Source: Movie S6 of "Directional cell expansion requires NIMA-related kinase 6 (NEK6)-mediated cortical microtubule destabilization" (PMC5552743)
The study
The authors ask how the protein kinase NEK6 acts on cortical microtubules, the arrays under the plasma membrane that guide the direction of plant cell growth. They compare wild type, nek6 mutants and plants overexpressing NEK6, and film tagged NEK6 in living cells.

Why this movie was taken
NEK6-GFP was already known to form moving particles associated with cortical microtubules, but how they move on them was unclear. Transgenic Arabidopsis expressing both NEK6-GFP (shown in magenta) and the microtubule marker mCherry-TUB6 (a beta-tubulin, shown in green) was filmed by spinning-disk confocal microscopy. The cells are epidermal cells of 4-day-old seedlings, from hypocotyl or cotyledon (which one is not stated for this movie). Single merged panel; one frame every 2 s, clock 0 to 118 s; scale bar 2 µm. The authors drew circles around selected microtubule plus ends and squares around selected minus ends.

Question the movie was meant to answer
Where is NEK6 relative to the microtubules and their ends, and how does it behave over time?

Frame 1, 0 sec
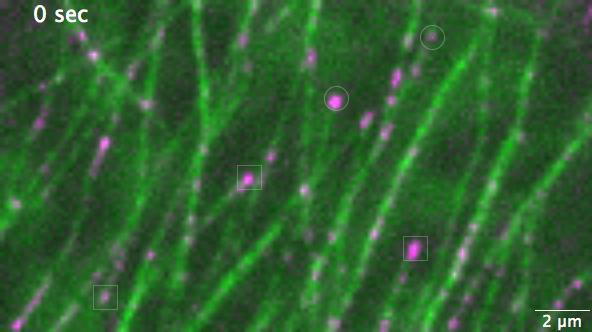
Beneath the plasma membrane of this epidermal cell lies the cortical microtubule array, which plant cells build without centrosomes. In such arrays, γ-tubulin complexes nucleate new microtubules, often on existing ones. Plus ends alternate between growth and shrinkage, while minus ends released by severing mostly shorten slowly, so a polymer can migrate by treadmilling although its lattice stays anchored to the membrane. The array's alignment guides cellulose deposition and thereby the direction of growth. NEK6 is a kinase that can phosphorylate β-tubulin, so where it gathers could determine which microtubules, or which parts of them, it modifies. The movie tests whether NEK6 particles stay put on the lattice, travel along it or follow its ends.

At the start, mCherry-TUB6 shows a mostly co-aligned interphase array, with some filaments crossing and others thick enough to be probable bundles. NEK6-GFP is unevenly distributed: it forms discrete particles strung along the microtubules, plus a few short streaks. Some of the strongest accumulations sit at marked ends, two at minus ends and one at a plus end, where tubulin signal is weak, whereas other marked ends carry only faint NEK6. NEK6 is therefore not confined to one end type. The polarity comes from the authors' marks; a single frame cannot show which ends are growing or shrinking.

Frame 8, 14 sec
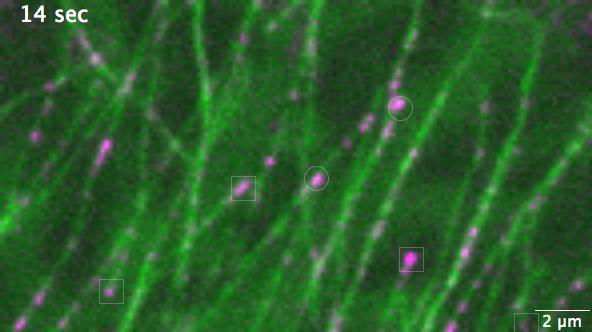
NEK6 is travelling with microtubule ends while much of the NEK6 on the lattice stays put. Over 14 s, the particles at the two marked plus ends each move about 3 µm along their microtubule tracks, roughly 12 µm/min. One starts slowly and then speeds up, brightening along the way, though overlap with particles on a neighbouring microtubule could account for some of that. The other, brighter particle runs at about 15 µm/min and halts by 12 s.

In wild-type Arabidopsis cotyledon cells, plus ends grow at about 7 µm/min and shrink at about 19 µm/min (PMC5443160), so these speeds fit plus-end shrinkage better. Tubulin is lost behind each tip as it passes and remains ahead of it, as expected if NEK6 rides a retreating tip. A motor-like particle gliding along an intact lattice is much less likely.

The minus-end particles creep about 0.3–0.5 µm, consistent with slow depolymerization (about 1.4 µm/min in the same study). NEK6 probably either promotes subunit loss or simply recognizes shrinking ends; co-movement alone cannot separate these.

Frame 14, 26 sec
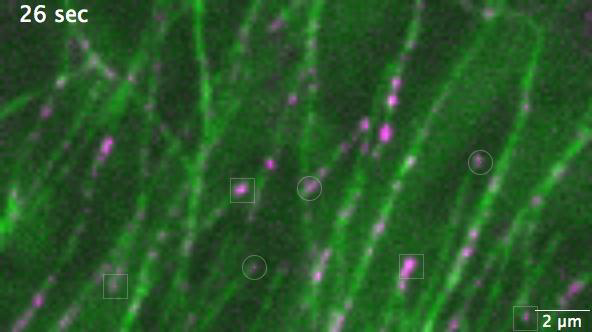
NEK6 is not locked to fast-retreating plus ends: it can ride one and then stop. The brightest plus-end particle moves about 1 µm in 4 s (near 15 µm/min), then halts by 20 s and stays bright to 26 s. From about 22 s the tubulin just ahead of it disappears, so the end probably shrank on and left NEK6 behind, although overlapping microtubules make this uncertain.

The other original particle also stalls, spreading into a short pair of spots and dimming where its track crosses another filament. At 24 s the authors mark a plus end at this pair, and by 26 s it has backed about 0.3 µm toward a neighbouring row of NEK6 spots, roughly opposite to the first retreat. Microtubules of different polarity probably overlap here and share the NEK6 left behind.

Two other newly marked plus ends retreat at about 12 µm/min carrying only faint NEK6, so a large particle is not needed for rapid shrinkage. One lies farther along the track of the stalled pair and could be the same microtubule shrinking beyond it.

The brightest minus-end particle creeps only about 0.3 µm and has a short NEK6 tail ahead of it on the filament it is approaching. That suits NEK6 collecting at slowly shortening ends, but lattice particles nearby could also contribute.

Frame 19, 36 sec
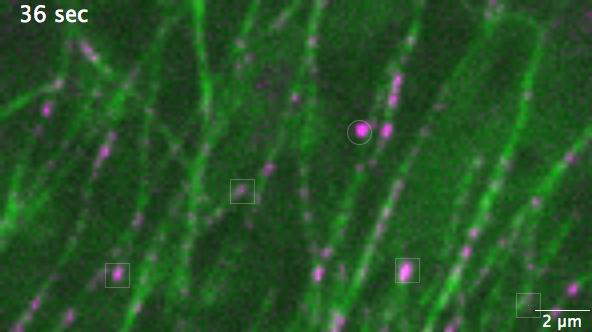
A shrinking plus end appears to gather NEK6 from the lattice it consumes. One marked plus end, faint at 26 s, retreats about 2.8 µm in 10 s (near 17 µm/min) and grows into one of the brightest particles. Small NEK6 spots lying ahead on its track vanish as it reaches them and none reappear behind, while an adjacent lattice particle stays put. Tubulin is lost stretch by stretch as the tip passes, so NEK6 probably remains bound near the disassembling tip as tubulin goes from beneath it; a motor sweeping up particles on an intact lattice is unlikely.

The plus end that left its NEK6 behind seems to keep shrinking without it: beyond the halted particle, tubulin continues to disappear along the filament until about 32 s, at a pace typical of plus-end shrinkage. A further marked plus end shrinks at about 13 µm/min and stays faint before its mark ends. Loading therefore varies, perhaps with the NEK6 available on the lattice, and fast shrinkage does not require much of it.

Minus ends creep at most about 0.5 µm: one brightens, two dim. The brightest merges with the tail that lay ahead of it, suggesting slow collection there too.

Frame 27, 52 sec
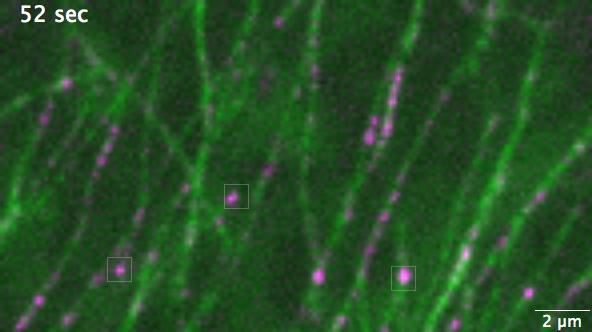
The NEK6 particle riding a shrinking plus end comes apart when it stops. Within 2 s the bright particle moves another 0.4 µm or so toward the neighbouring bundle and splits into dimmer spots, which stay beside it to 52 s. The tip probably disappeared or was rescued at this contact, leaving NEK6 on lattice or overlapping filaments.

A growing microtubule supplies the missing contrast. Its unmarked end emerges at the brightest minus-end particle and extends about 1.5 µm in 16 s (near 6 µm/min), away from the direction in which that particle creeps. The pace is as expected for plus-end growth, and its tip carries only faint NEK6 although abundant NEK6 lies at its base. Strong accumulation therefore seems to favour shortening ends. Whether the filament was nucleated there or simply grew past cannot be seen.

The three minus ends still marked creep about 0.2–0.4 µm. The fastest brightens, and the brightest condenses from an elongated patch into one compact particle, again fitting slow collection. Beside the fourth, whose mark ends after 46 s, a bright particle appears by 50 s as NEK6 spots and tubulin along its filament disappear. The plus end may have collapsed onto the minus end, but a particle arriving from a neighbouring filament is also possible.

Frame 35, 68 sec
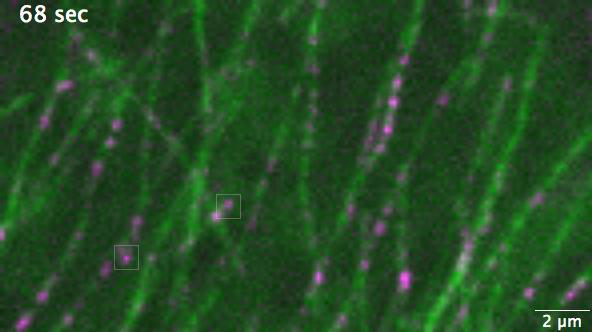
NEK6 now persists at slowly retreating minus ends without building up steadily. The two minus ends that stay marked creep about 0.4–0.5 µm in 16 s (1–2 µm/min), and their NEK6 flickers and ends no brighter, despite one closing on a lattice spot. Collection is therefore probably offset by release, which weakens my picture of steady loading. The brightest minus-end particle, unmarked after 54 s, stays bright and barely moves.

The growing end noted earlier advances roughly another 1.2 µm by 62 s (near 7 µm/min) with only faint NEK6, until it reaches a crossing filament and can no longer be followed. Rapid growth thus continues without the large particles seen at some shrinking ends.

NEK6 particles are also not fixed aggregates. The bright particle that formed beside the fourth minus end stretches into a streak from about 56 s and then divides: a dimmer spot moves about 1 µm away along the filament by 66 s, while the rest stays at the original position, clearly weaker than before. Tubulin signal strengthens along the filament leading to it from about 64 s. The departing NEK6 may be following an end or new binding sites on that filament, though exchange between separate spots would look similar.

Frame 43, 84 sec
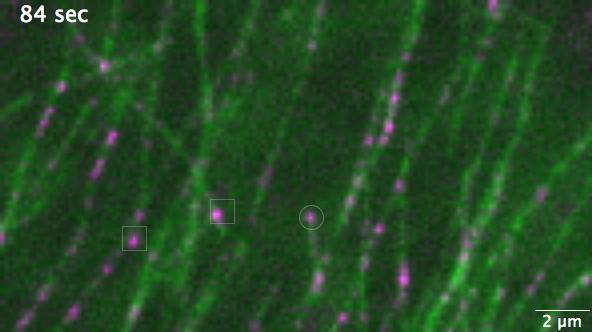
A plus end is now shrinking with NEK6 riding on it, and this is the clearest case so far. From 74 to 84 s the tip retreats about 4 µm at a steady pace (near 25 µm/min, faster than the earlier ones). Tubulin signal remains ahead of it but is lost along the stretch it has crossed, so depolymerization explains the motion much better than a motor gliding on an intact lattice. NEK6 at this tip starts faint and brightens by 82–84 s, without reaching the brightest particles, probably because the tip retains some of the NEK6 from the lattice it consumes.

One marked minus end clearly gains NEK6: its end particle closes on a lattice spot that barely moves, and by 82–84 s the two form one bright, compact particle. The other retreats about 0.75 µm in 16 s (near 3 µm/min) and brightens only slightly, hardly more than its usual flicker. This restores some support for collection at minus ends, which I had weakened at 68 s, although loading remains intermittent.

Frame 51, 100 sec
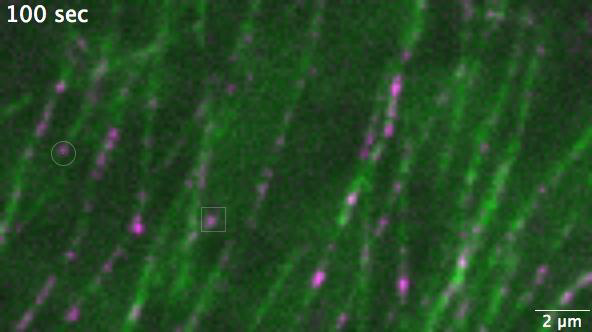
The clearest shrinking plus end now carries its NEK6 into a stationary lattice patch and stops there. The tip covers about 2.1 µm from 84 to 92 s (near 16 µm/min), leaving little tubulin along its track, and its NEK6 merges with the patch into one bright particle that persists to 100 s. Stopping therefore does not always disperse NEK6, as it did at 52 s. The microtubule was probably rescued there or shrank completely to that point, but this movie cannot show whether NEK6 caused the stop.

A newly marked plus end retreats about 1.7 µm in 8 s, speeding up to about 15 µm/min, and its faint NEK6 becomes a distinct spot.

The two minus ends diverge. One creeps about 0.5 µm (2 µm/min) and ends compact and bright. The other loses about half its NEK6 between 84 and 86 s, just as a separate spot appears 0.8 µm away. By 88 s that spot has reached a neighbouring filament and stays there as a patch, and tubulin disappears along the stretch it crossed. A crossing microtubule probably shrank past at about 20 µm/min and carried off NEK6 lying where the two overlapped. The minus end falls to about a third of its signal by 90 s and recovers to about half by 100 s, moving about 0.4 µm. Shrinking tips can therefore redistribute NEK6 between neighbouring microtubules.

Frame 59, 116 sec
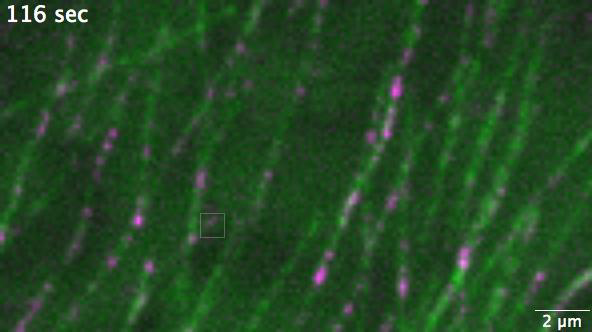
A second microtubule now repeats the clearest case: NEK6 rides an unmarked tip that retreats about 2.7 µm from 106 to 116 s (near 16 µm/min), and tubulin vanishes along the stretch it crosses. The tip sets out from the NEK6 patch on the filament beside the remaining marked minus end, carrying faint NEK6. At 114–116 s it reaches a lattice spot that had stayed still, and the two become one bright, compact particle. The polarity is unmarked, but the speed is that of a shrinking plus end.

The marked plus end retreats another 1.2 µm from 100 to 104 s (near 19 µm/min). Its NEK6 then stays put and partly fades by 116 s, again suggesting release after stopping.

The remaining marked minus end keeps its moderate NEK6 to 108 s. By 110 s it is dimmer and spread out, and by 116 s it is nearly gone, though the end creeps only about 0.2 µm. Loss of binding sites or detachment fits better than a focus change, because the bright unmarked minus-end particle nearby persists. On the filament between them, the NEK6 patch condenses by 110 s as tubulin above it weakens.

Overall, NEK6 accumulates reversibly at shortening ends; whether it drives that shortening needs the mutant and overexpression comparisons.

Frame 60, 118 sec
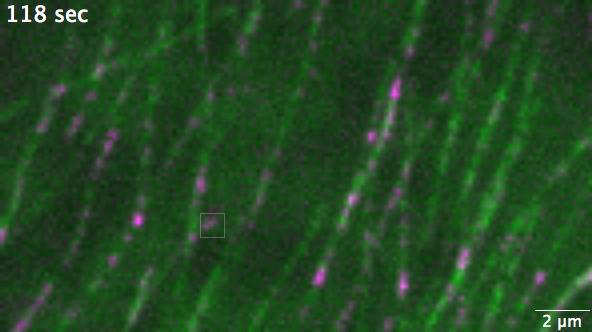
In these last 2 s most of the array barely changes, but one microtubule is still shrinking. The unmarked tip that had just gathered a bright NEK6 particle retreats about another 0.6 µm (near 18 µm/min), and tubulin is lost where the particle sat. NEK6 is now found farther along the filament and is dimmer, at roughly half its signal. The tip therefore seems to have moved on with only part of its load, the rest being released; with no later frame, a brief fluctuation cannot be excluded. The remaining filament ahead of the tip stays.

NEK6 stays at most of its other bright sites, so stability differs from particle to particle. The marked minus end does not measurably shorten, but a faint NEK6 streak is a little clearer there than at 116 s. The earlier loss may therefore have been incomplete, although a change this small could be noise.

The movie closes with NEK6 on the lattice and at selected ends, moving mainly where ends retreat. Its causal effect on shortening remains untested here.

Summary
Cortical microtubules beneath the plasma membrane turn over mainly at their ends, with fast growth or shrinkage at plus ends and slow shortening at minus ends. NEK6 sits along this changing array as lattice spots, many nearly stationary, and gathers at some ends. From 0 to 14 s, two plus-end particles travelled at about 12–15 µm/min, too fast for typical growth (about 7 µm/min) but within reach of plus-end shrinkage (about 19 µm/min; PMC5443160). From 26 to 36 s, one retreating tip brightened as lattice spots ahead of it vanished and tubulin was lost behind it. The clearest case ran from 74 to 92 s: tubulin disappeared along the path while NEK6 followed the tip at 16–25 µm/min, then merged with a stationary patch. An unmarked tip did much the same from 106 to 118 s. A particle that stopped near 36 s instead split apart, and another stayed behind at 20 s while its microtubule apparently shrank on. Marked minus ends crept at roughly 1–3 µm/min, loading NEK6 intermittently; two lost most of it within seconds (84–90 and 108–116 s), the first as a crossing microtubule apparently shrank past and carried NEK6 to a neighbouring filament. A growing end (36–62 s) carried only faint NEK6. NEK6 probably collects from the disappearing lattice and leaves reversibly.

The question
The movie answers where NEK6 is and how it behaves fairly clearly, but why only partly. NEK6 lies on the lattice and at both plus and minus ends (0 s), and its moving particles mainly follow shortening ends. Frames from 74–92 s show this best, supported by 26–36 and 106–118 s. Minus-end association is visible at 0, 26, 68 and 100 s. Accumulation is variable and reversible: some fast-shrinking ends carry little NEK6, and 108–116 s shows loss. For most ends polarity rests on the authors' marks, and overlap obscures some events. Whether NEK6 causes depolymerization, or only recognizes it, cannot be decided here; that needs mutant and overexpression comparisons.

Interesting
1. One strongly loaded minus-end particle slowed almost to a halt: it moved about 0.6 µm from 0 to 26 s, but only about 0.2 µm from 68 to 118 s, while its NEK6 fell gradually by roughly 40% and remained among the brighter sites. NEK6 presence may therefore be insufficient for shortening, or the microtubule may already have gone. Confidence is moderate, because its mark ends after 54 s. Tracking NEK6 amount against end speed, with wild-type and kinase-dead NEK6, would test this.

2. Shrinking tips seem to redistribute NEK6. One took NEK6 from a minus-end particle and left it on a neighbouring filament (84–88 s); another delivered its load to a stationary patch and stopped (92–100 s). Patches could mark rescue sites, or simply crossings or remaining lattice. Confidence in the movements is good, in the cause of stopping low. Mapping rescues relative to patches, and reconstituting purified NEK6 with dynamic microtubules, would help.

3. A row of NEK6 spots on one filament or bundle persists from 0 to 118 s while the array around it changes, suggesting preferred binding sites. Confidence is moderate, because exchange is invisible. FRAP and bundle markers could distinguish stable binding from rapid replacement.

